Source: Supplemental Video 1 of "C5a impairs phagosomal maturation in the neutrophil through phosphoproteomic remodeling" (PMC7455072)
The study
The authors expose neutrophils from human blood to Staphylococcus aureus bioparticles and test how the complement fragment C5a affects particle uptake, protein phosphorylation and the pH of the phagosome.

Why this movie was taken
It is live cell imaging supporting the dual-label probe that the authors use, mostly by flow cytometry, to measure uptake and phagosomal pH separately. Human neutrophils are filmed with S. aureus particles carrying two dyes: AF488 (green, insensitive to pH) and pHrodo red (brighter as pH falls). Green and red together appear yellow. The colours are overlaid on what looks like a transmitted-light image. A blue signal is also present; the text available does not say what it is, but it is probably a nuclear stain. There is one image panel, with a black empty area at the left. No drug treatment is stated for this movie. Stills at 25 min and an earlier time were cropped from it, but the frame interval and total length are not given. No clock or scale bar is visible in the frames seen.

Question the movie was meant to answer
Do the two dye signals of the particles change over time, and how does any change relate to particle uptake by the cells?

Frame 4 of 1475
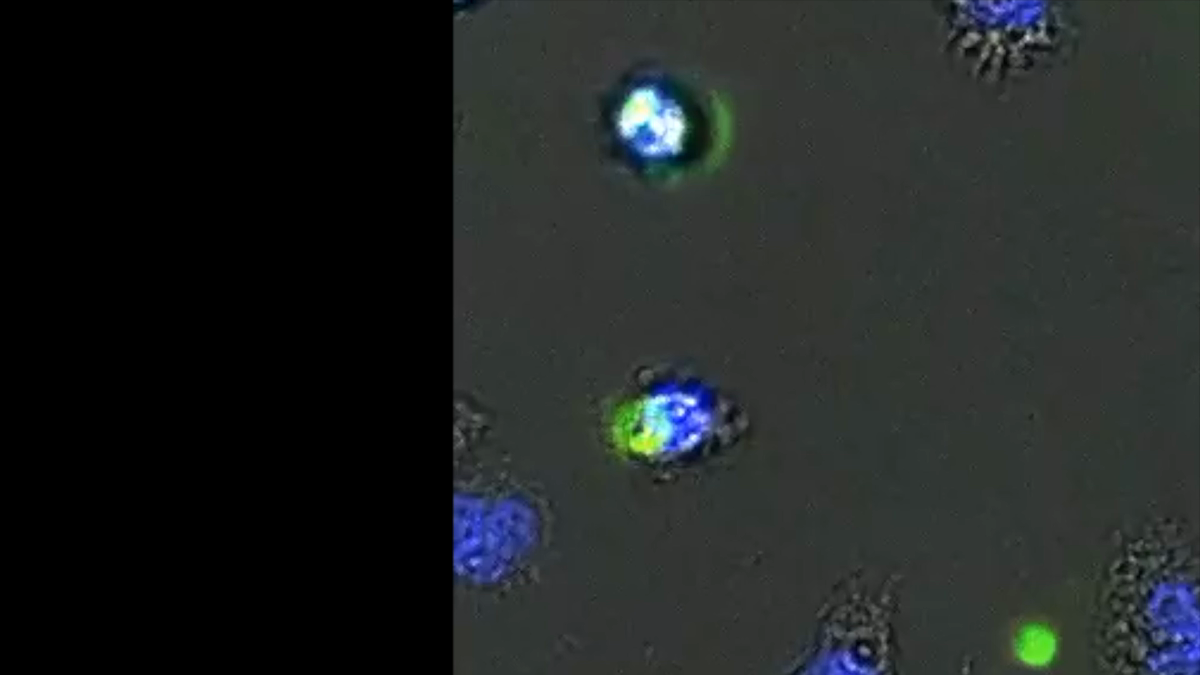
Human neutrophils are meeting killed *S. aureus* particles, which they normally bind through complement and Fc receptors, enclose by actin-driven membrane extension and seal into a phagosome. Granules then fuse with that compartment, and its pH reflects a balance: V-ATPase pumps protons in, while superoxide made by NADPH oxidase consumes them, so in other work neutrophil phagosomes often acidify more slowly than those of macrophages. The two dyes separate these steps: AF488 tracks the particle whatever its pH, and pHrodo rises only as its surroundings become acidic.

Several neutrophils here are spread and granular with no obvious particle signal, and one at the upper edge has a frilled margin that suggests active membrane protrusion. The probable nuclear stain marks each cell body. Near the lower right cell, a particle or small clump lies free and shows essentially AF488 alone, as expected at the near-neutral pH of medium. The compact central neutrophil already carries AF488 material against one side, with a patch where pHrodo overlaps it, so some cargo is probably enclosed and beginning to acidify. One frame cannot prove internalization. The rounded upper cell also has overlapping signals, but its brightness and blur make its pH state uncertain.

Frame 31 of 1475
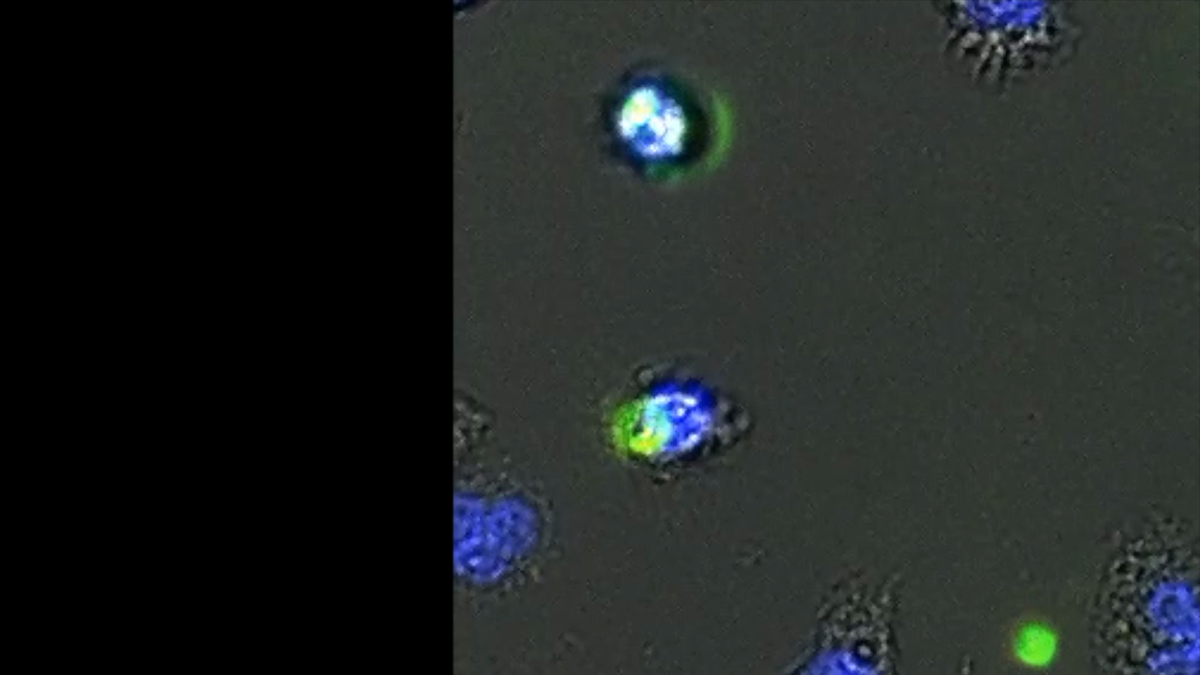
The system did not visibly change over this interval, because the same exposure is still being shown. The central neutrophil keeps its AF488-bearing cargo pressed against the same side of the nucleus, and the pHrodo overlap stays the same patch. The free particle near the lower right cell still shows essentially AF488 alone and has not moved at all, although an unattached particle in liquid should at least jitter.

This stillness therefore says nothing about the cells: it cannot be read as a stalled proton pump or as superoxide holding the pH up. The frilled margin of the upper-edge cell is frozen for the same reason, so its fixed shape counts neither for nor against active protrusion. These frames serve as the baseline for judging later changes.

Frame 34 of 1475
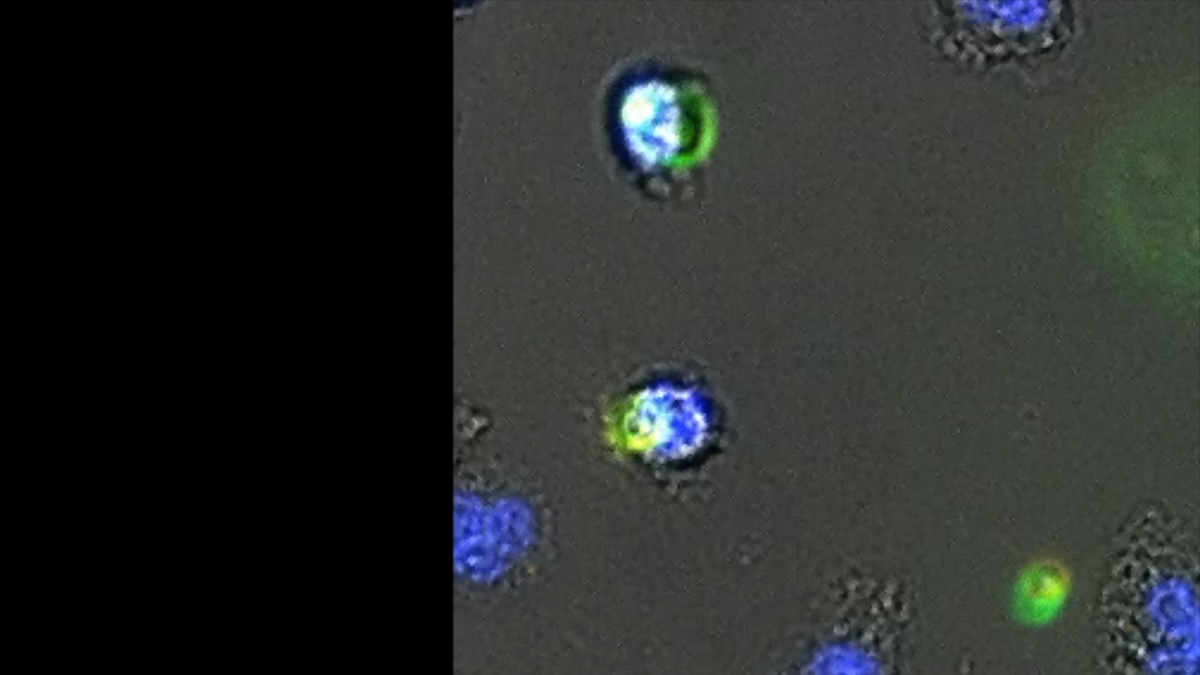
The neutrophils are actively remodelling their edges, while unbound particles still drift in the medium. The central cell has pulled in the granular protrusion opposite its cargo and rounded up, probably through actomyosin contraction. The upper-edge cell's long frills have given way to a shorter, more compact margin, so that edge is dynamic, as I first suggested. The cells changed together in one step, which fits the idea that each exposure is held over several video frames.

The central cargo has gained pHrodo relative to AF488, from about half to about 0.7 in display units once the neutral background is subtracted, while its AF488 stays level. This fits the start of phagosomal acidification, although bright cell edges lie over the cargo and one step is little evidence.

The free particle has shifted and now looks elongated, with a pHrodo spot at one end, but no neutrophil surrounds it and its overall dye balance is unchanged. The dyes were probably captured at slightly different positions as it moved. A diffuse AF488 haze near the right edge is probably another particle out of focus. The rounded upper cell's AF488 crescent now looks closer and sharper against it, consistent with surface contact but not proof of uptake; focus may contribute.

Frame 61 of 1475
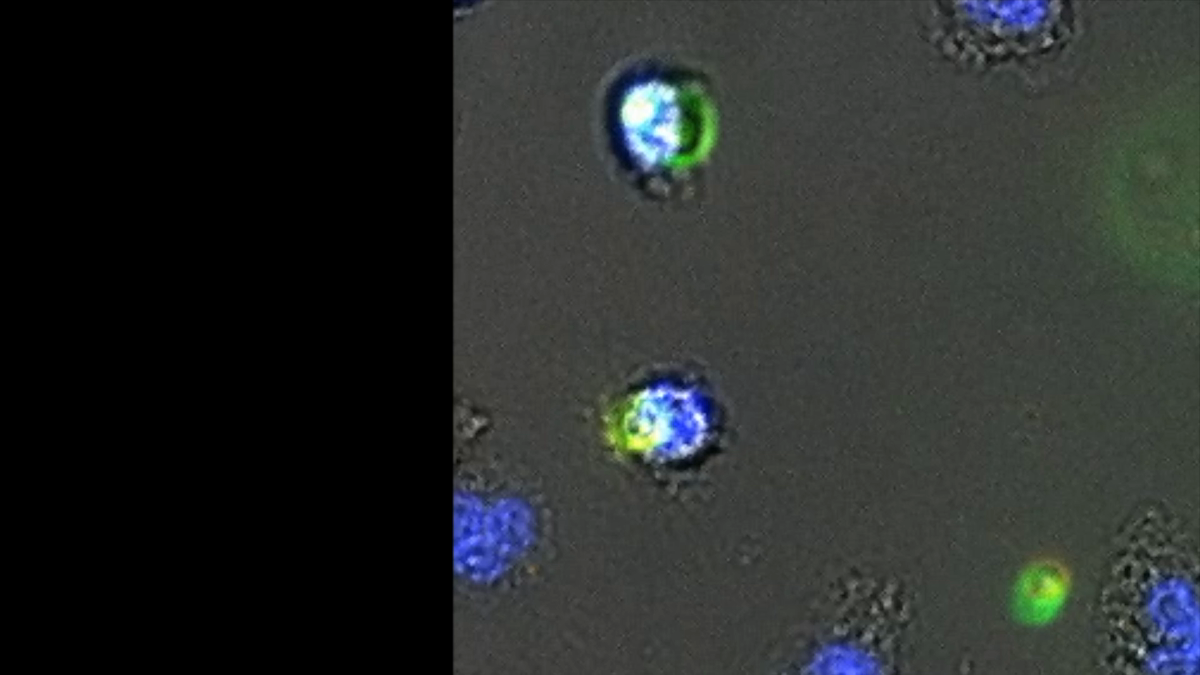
The neutrophils and particles show no biological change here. The central cell stays rounded with the same pHrodo overlap on its AF488 cargo, the upper cell keeps its AF488 crescent, and the spread cells hold identical granule patterns and margins.

Even the unattached particle, which had just been moving in the medium, is fixed together with its offset pHrodo spot. A free particle and granule-filled living cells would not all stop at once, so this is one exposure held again. The earlier hold, followed by a step around frames 31 to 34, suggests roughly 30 video frames per exposure, and so perhaps about 50 real time points in the movie. Cell movement and pHrodo gain should therefore be judged between steps. This hold adds no evidence about proton pumping, oxidase activity or uptake, and the pHrodo gain of the central cargo rests so far on a single step.

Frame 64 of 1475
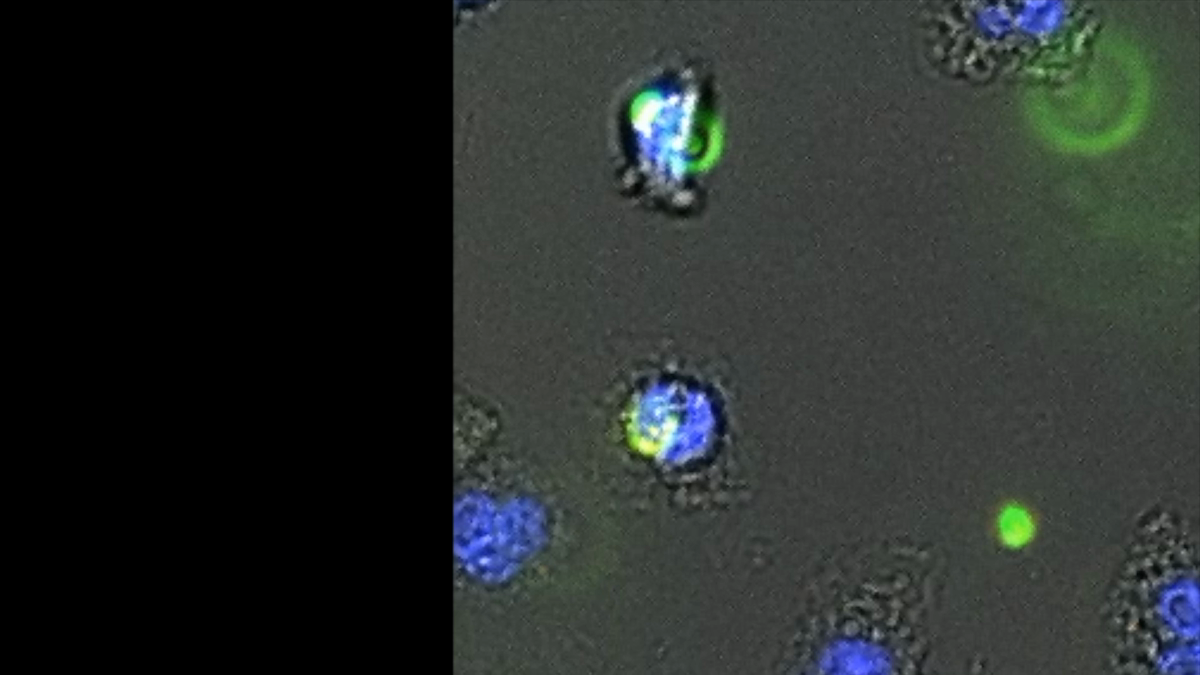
The neutrophils are reshaping again as another exposure arrives, about 30 frames after the last step, which supports the held-exposure reading. The central cell has put out a thin granular margin around its compact body, so its earlier rounding was a reversible retraction, probably part of a cycle of actin-driven protrusion and actomyosin contraction. Its cargo stays on the same side and keeps the higher pHrodo share it had gained in the step before, with only a slight further rise, so that gain was not a one-exposure fluctuation.

The upper cell has elongated and bears small knobs at one end. Its AF488 signal now separates into a spot and a crescent on opposite sides, suggesting at least two particles or clumps, bound or internalized. The crescent's dye balance is about that of the free particle, so it shows no sign of acidification. The upper-edge neutrophil shows two nuclear lobes, and an out-of-focus AF488 particle overlaps its margin, probably at another height, so contact is unproven.

The free particle has drifted and is compact and almost purely AF488 again. Losing the offset pHrodo spot supports motion between dye captures, rather than acidification.

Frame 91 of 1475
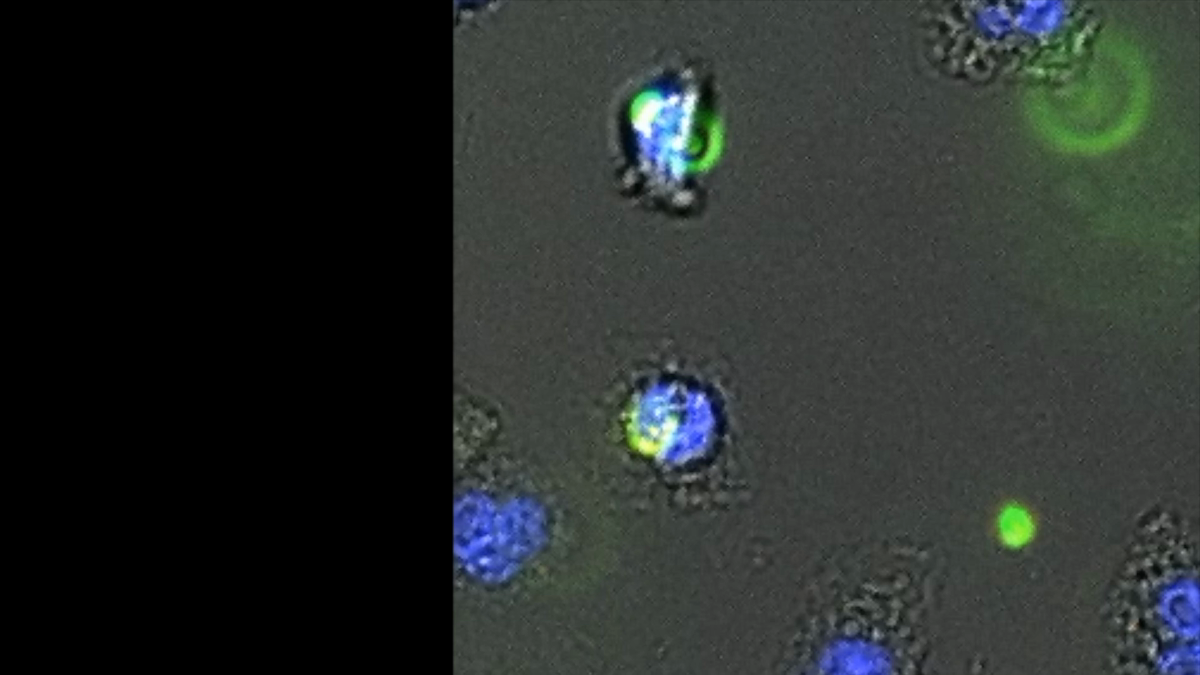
The neutrophils and particles show no biological change over this interval. The central cell keeps its thin granular margin and the same pHrodo overlap on its AF488 cargo, the upper cell keeps its knobs and separate AF488 spot and crescent, and even the free particle, which drifted at each earlier step, stays exactly in place. This is the third exposure being held, so the stillness says nothing about proton pumping, oxidase activity or the speed of uptake.

So far the movie has therefore given only three real time points. Across them the cell edges have clearly remodelled, and the central cargo's pHrodo has risen relative to AF488, from about 0.5 to above 0.7, while the free particle has stayed near 0.3. That contrast favours early acidification of held cargo over a change in illumination. My suggestion that the central cell cycles between protrusion and contraction rests on a single retraction and re-extension, so it remains tentative.

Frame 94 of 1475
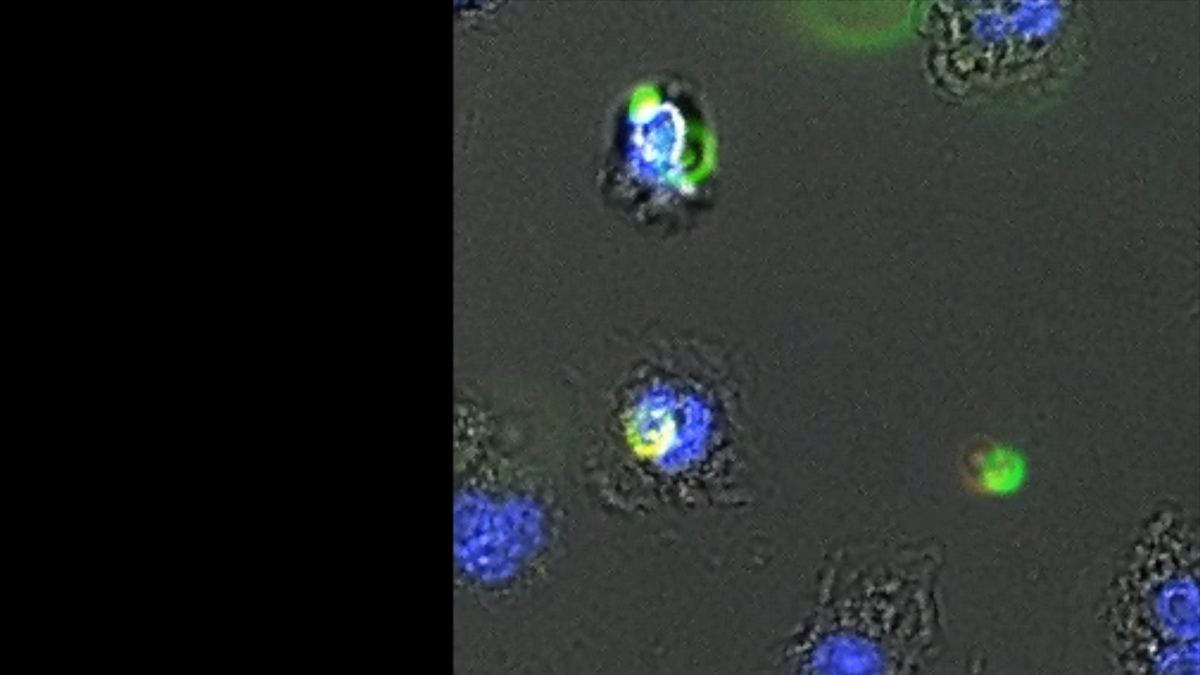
The neutrophils are spreading further at this fourth time point. The central cell's thin granular margin has widened on nearly all sides and its dark, rounded rim has softened, so it is flattening onto the substrate, probably by actin-driven lamellar extension. This continues the last step rather than completing another cycle. Its cargo stays beside the nucleus as a curved patch in which pHrodo has gained again on AF488, to nearly 0.9, while the free particle stays near 0.3. The phagosome is therefore probably acidifying while the cell spreads. The lower cell also pushes out a broader, angular granular sheet, though not clearly toward any particle.

The upper cell has replaced its knobs with a granular fringe while keeping both AF488 signals, which favours stable attachment or enclosure over chance overlap. Its crescent still has the dye balance of a free particle.

A faint, defocused AF488 arc still lies along the outer margin of the upper-edge neutrophil, and a larger defocused particle sits beside its opposite flank; both are probably at another height, so binding remains open. The free particle has drifted away from the lower cells, and its offset pHrodo and transmitted-light images again fit motion between captures, not acidification.

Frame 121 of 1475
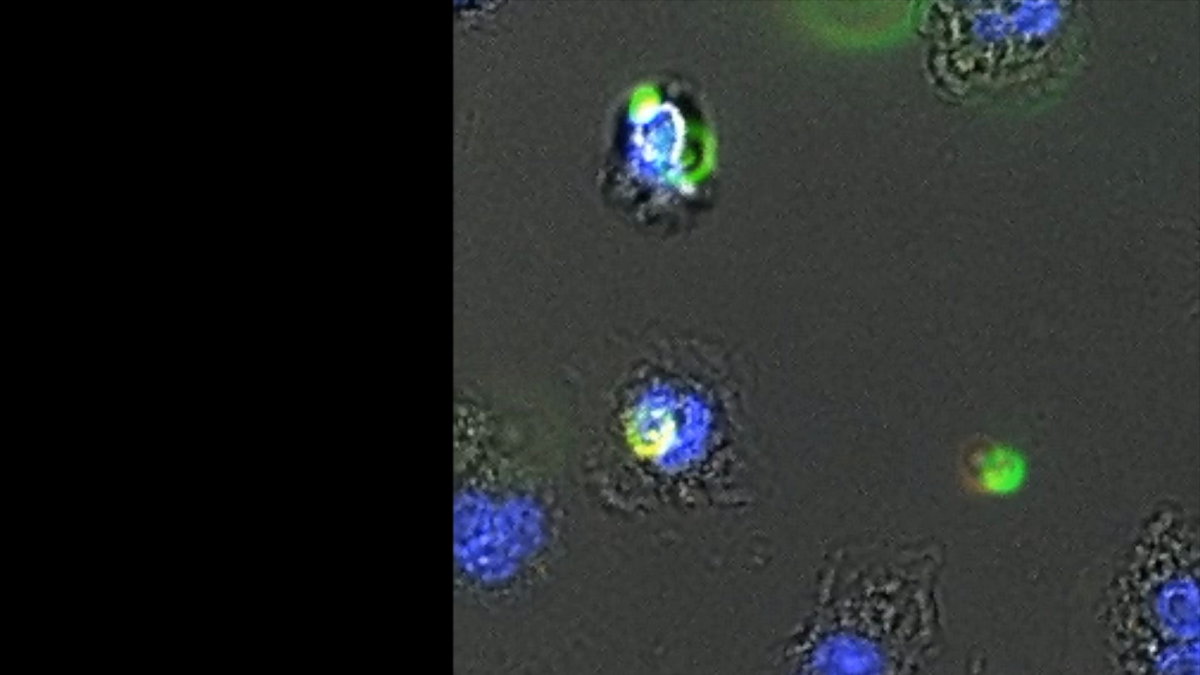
The neutrophils and particles show no biological change here; the fourth exposure is simply being held. The central cell's wide granular margin, its curved patch of overlapping pHrodo and AF488, and the upper cell's fringe and two AF488 signals are all unchanged. The unattached particle is also motionless, with the same pHrodo offset, although it moved at every earlier step. The stillness therefore says nothing about how fast the cells spread, take up particles or acidify phagosomes.

The AF488 arc along the outer margin of the upper-edge neutrophil and the larger defocused particle beside its opposite flank are frozen too, so their persistence here does not show that either is bound.

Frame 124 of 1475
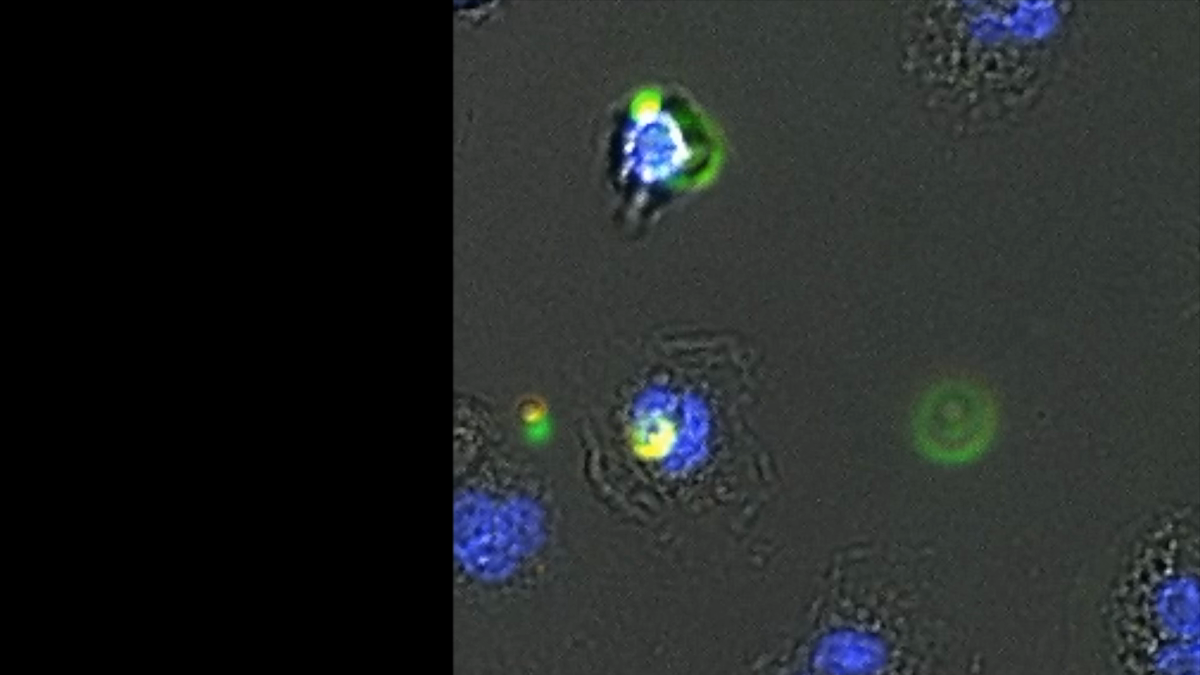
The neutrophils keep spreading at this fifth time point. The central cell's granular margin has become a wider, thinner skirt with curved, roughly concentric ridges, probably membrane ruffles or folds in an actin-rich lamella. The lower and upper-edge cells also look flatter and lower in contrast, though a small focus change could add to this. The upper cell instead draws its fringe into a short tail and stays rounded, probably through local contraction, while keeping both AF488 signals; its crescent remains as AF488-dominant as free particles.

The central cargo is a more compact patch beside the nucleus. Its pHrodo share edges up to about 0.9 of AF488, continuing a rise that began near 0.5, so its phagosome has probably been acidifying since the first exposure. The two dyes have stayed registered across successive exposures, while a moving particle shows them offset, which suggests that the cell is holding this cargo still.

The free particle, if it is the same one, has moved out of focus. Another with offset dyes has appeared near the left cell, without visible engulfment; its pHrodo spot is stronger than that of the first free particle, so free particles are not all alike. The AF488 arc beside the upper-edge cell is gone, so firm binding there is unlikely.

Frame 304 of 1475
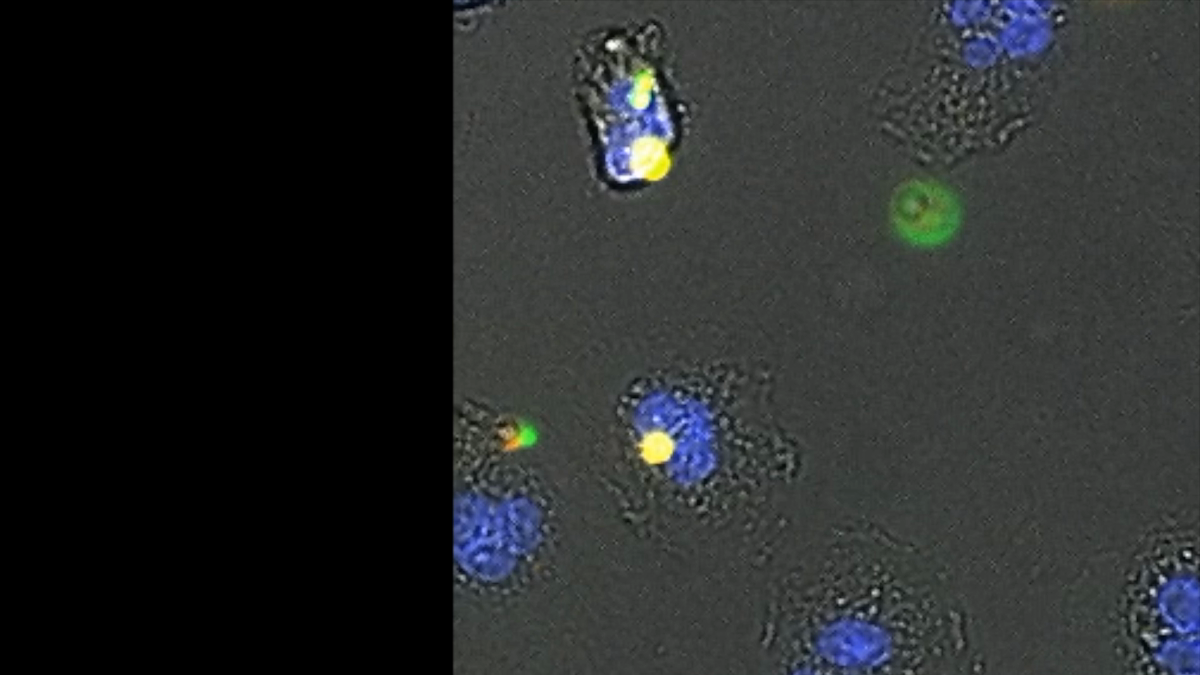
The upper neutrophil is now probably acidifying a phagosome, while the one in the central cell has levelled off. The upper cell's larger cargo stayed as an AF488-dominant crescent on the cell's flank, with the dye balance of a free particle, through frame 154. It then gained pHrodo steeply, from about 0.3 of AF488 to equality by this frame, and became a compact ball lying closer to the nucleus. The gain began while the cargo was still at the margin, so it was probably already sealed there, with V-ATPase outpacing proton consumption. AF488 rose too as the cargo compacted and came into focus, so brightness alone proves little, but the changed dye balance fits acidification. The cell's smaller cargo gains pHrodo more gradually, starting before or around the large one's jump and ending below it, so phagosomes seem to mature individually.

The same neutrophil retracts its tail, then flattens and extends a granular lamella from the opposite end, revealing nuclear lobes. The central cargo condenses into an evenly dual-labelled spot and reaches a plateau at about frame 214, though near-saturation could hide a further fall in pH. The left particle lingers around a neighbouring cell's margin with its dyes separated, so firm capture is unproven. It carries distinct pHrodo without being enclosed, so pHrodo in a single frame does not prove acidification.

